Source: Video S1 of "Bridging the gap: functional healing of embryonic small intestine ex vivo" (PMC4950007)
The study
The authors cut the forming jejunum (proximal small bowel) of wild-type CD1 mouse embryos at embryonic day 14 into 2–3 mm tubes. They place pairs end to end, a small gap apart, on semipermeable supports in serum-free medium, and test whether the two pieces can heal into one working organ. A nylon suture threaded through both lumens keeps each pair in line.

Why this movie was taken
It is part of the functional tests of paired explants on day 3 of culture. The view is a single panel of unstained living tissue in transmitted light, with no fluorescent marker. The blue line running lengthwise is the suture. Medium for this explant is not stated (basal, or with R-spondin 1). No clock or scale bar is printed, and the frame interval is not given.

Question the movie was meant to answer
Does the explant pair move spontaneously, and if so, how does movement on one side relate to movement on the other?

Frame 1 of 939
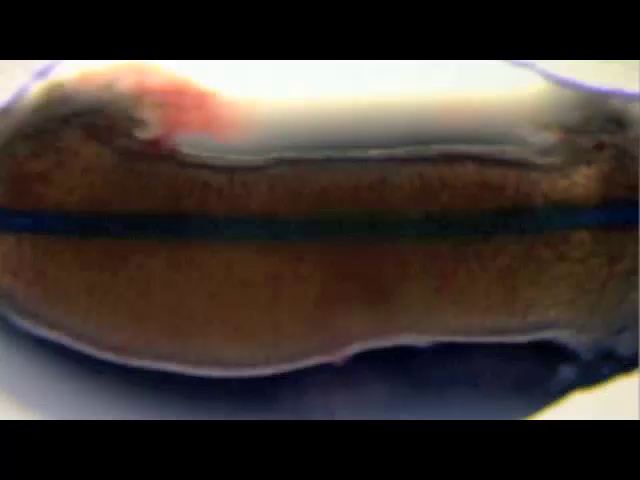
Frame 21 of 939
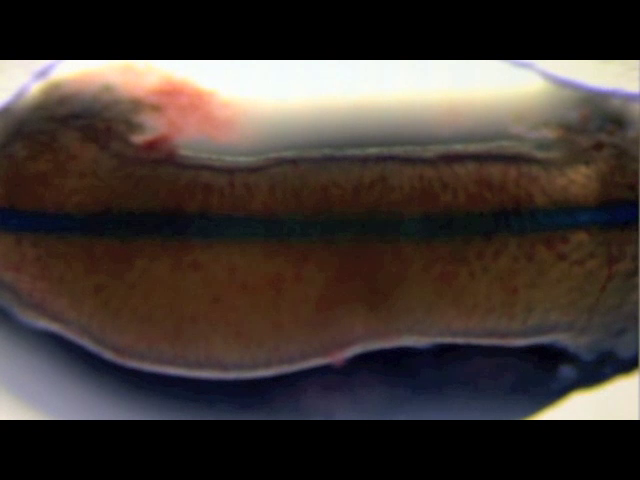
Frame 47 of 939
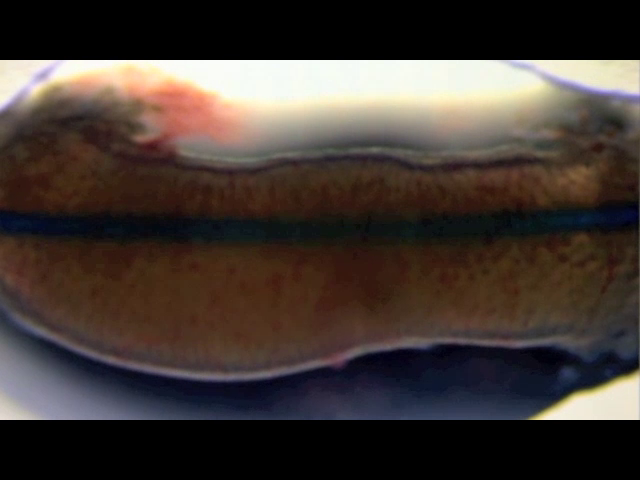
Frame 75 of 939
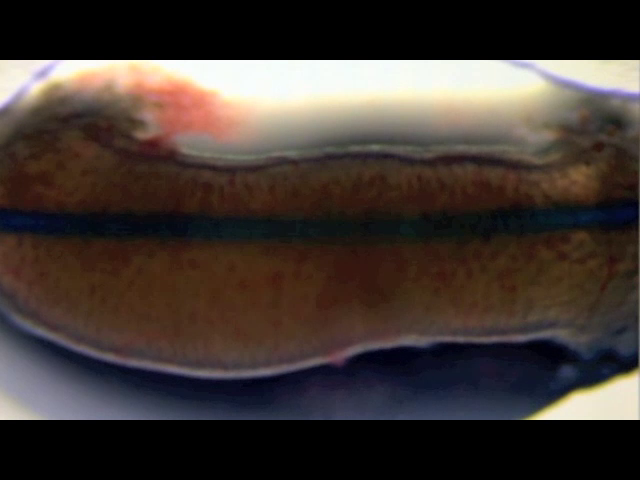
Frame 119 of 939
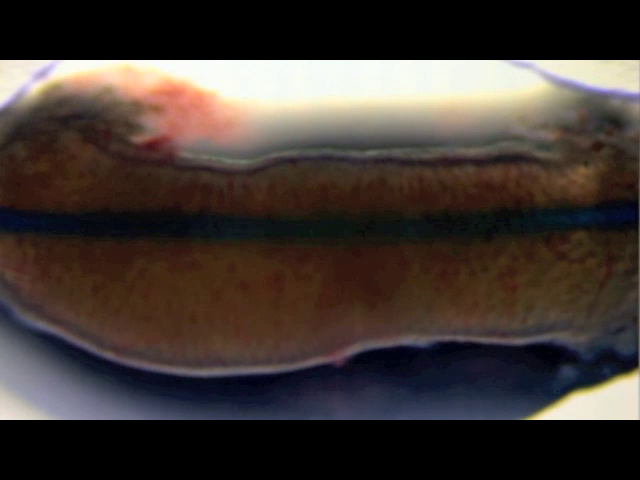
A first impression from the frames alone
Phase drift slows near synchrony and speeds up away from it, as in weakly coupled oscillators that nearly lock. From the peak frames already read (broader 19, 131, 249, 365, 497, 653, 821; narrower 78, 160, 270, 377, 501, 632, 770), the lag of narrower behind broader is about 59, 29, 21, 12, 4, -21 and -51 frames. The change per cycle is therefore about 30, 8, 9, 8, 25 and 30 frames. Two independent rhythms with a constant period difference would drift evenly. Slow passage near zero lag with faster drift on either side is a known signature of weak attraction between oscillators whose frequencies differ too much to lock. Inference: this would be evidence of an interaction in the timing itself, independent of the shallow troughs or the seam position. It does not distinguish muscle, nerve, stretch or fluid coupling. Seven cycles, peaks good to several frames, and changing periods make it suggestive only.

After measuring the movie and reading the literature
Two gut-end rhythms drift; coupling not shown
In one film, the two ends of a piece of fetal mouse gut squeeze at different, slowing rates and drift unevenly in and out of step over seven squeezes, but the step that crosses synchrony is fast rather than slow, and seven squeezes are too few to tell coupled from independent rhythms.

The first reader saw two ends of a gut tube contract at different rates, meeting near frame 500, and proposed that their drift slows near synchrony because the rhythms weakly attract.

Limits first. One movie and seven event pairs are available. The tests that would settle coupling (many cycles, cutting between the ends, unjoined pieces) cannot be run. My surrogate test failed its own positive control: it found simulated coupling in 0-12% of runs. Its null result therefore does not show independence.

What is seen: 7 of 7 event pairs are real, by a tracker that recovers known shifts to 0.03 px. The lag falls by 22, 4, 12, 10, 30 and 22 frames per cycle on the upper wall, and 26, 4, 12, 8, 24, 28 on the lower. Drift is uneven: three slow steps, three fast.

The stated pattern does not hold. The one step that crosses synchrony is fast (24-30 frames; 25 in the reader's list). The slow steps lie where the right end trails by 22-88 degrees. Tests of 'slowest near zero phase' give p from 0.06 to 0.32. Simple attraction predicts a fast approach and slow departure; the data lean the other way, not significantly (p=0.125). A coupling delay could fit but was chosen after the fact.

Whether the unevenness needs coupling at all depends on cycle jitter. With 2 frames it would (p about 0.005); with 4-6 frames, close to the fit residuals, p is 0.09-0.23 under smooth slowing. The first fast step depends on the site chosen and falls beside a field jolt; without it, drift mainly speeds up late, as the left end slows more.

The two-oscillator picture is also too simple. By frame 775 the right-half wall contracts 10 times at x=416-428, 9 at x=440-476 and 7 at x=512-524. Several sources with waves that fail on the way is my best account; that one site drives another is untested, and latencies from -40 to +50 frames do not show it.

The preparation is doubtful. The paper's stills of the healed pair match s002. By elimination this seamless, red-flecked tube is probably the E17 jejunum, though its thread is unexplained. If so, drift here says nothing about healing. s002 has 2-4 contractions per site and cannot test the pattern.

The paper reports no lag or drift. Uneven phase drift between gut regions is already shown in adult mouse intestine (PMC7494877). What is left is at most an unproven fetal example.

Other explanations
1. Delayed or one-way coupling with a preferred right-end lag (~20%). For: the 3 slow steps cluster at +22 to +88 degrees; simulations cannot exclude it. Against: six points; constant drift has the best AICc; mean-lag fit is post hoc.
2. Weak attraction to synchrony (reader) (~8%). For: cosine trend p=0.06 with the reader's peaks. Against: the synchrony-crossing step is fast; simple attractive sine coupling predicts fast approach and slow departure (1.39, 1.6, 1.55, 1.32, 0.78, 0.4 at K/D=0.6), and the data lean the other way (r=-0.59, p=0.125, not significant).
3. The fast-slow-fast shape made by timing error, jolt and site choice (~12%). For: first step depends on site; without it the shape is mainly a late speed-up, a check. Against: tracker control is accurate; left/right peaks repeat on two walls.

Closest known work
Nearest: PMC7494877 (opened), adult mouse small intestine: at frequency steps the phase difference rises slowly then fast at each dropped wave, with amplitude modulation and a coupled-oscillator model. Same: uneven phase drift between gut regions of different rate. Differs: adult, many beats. Left as new here: at most a fetal example, unproven at seven cycles.
PMC4740389 (opened): weakly coupled chain; lowering coupling gives growing phase slip, antiphase shortly before a frequency step. Model; the would-be lock is not at zero phase.
PMC12373395 (opened): chick gut organoids out of phase become synchronous after fusing; full synchrony, not drift.
PMC5319669 (opened): embryonic chick gut with many wave sources and annihilating waves at E9; same multi-source pattern, other species.
PMC8874353 (opened): chick wave-origin maps, bidirectional waves; no phase drift.

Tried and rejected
Surrogates with fitted jitter: near-zero power, so not used as evidence for independence; fixed-jitter versions reported instead. Hilbert phase: rejected, because pulse-shaped signals create within-beat wiggles of ~0.1-0.2 cycle, as large as the effect. Phase-model fits: six points, constant drift best AICc. Tracks at x=20 and x=104 misplace a left event (677) and inflate one step to 87 frames. Simple statement that the mid-right site drives the right end: latency varies too much. My earlier count '10 at x=428-440' is corrected: 10 at x=416-428, 9 at x=440-476. No exactly repeated frames.

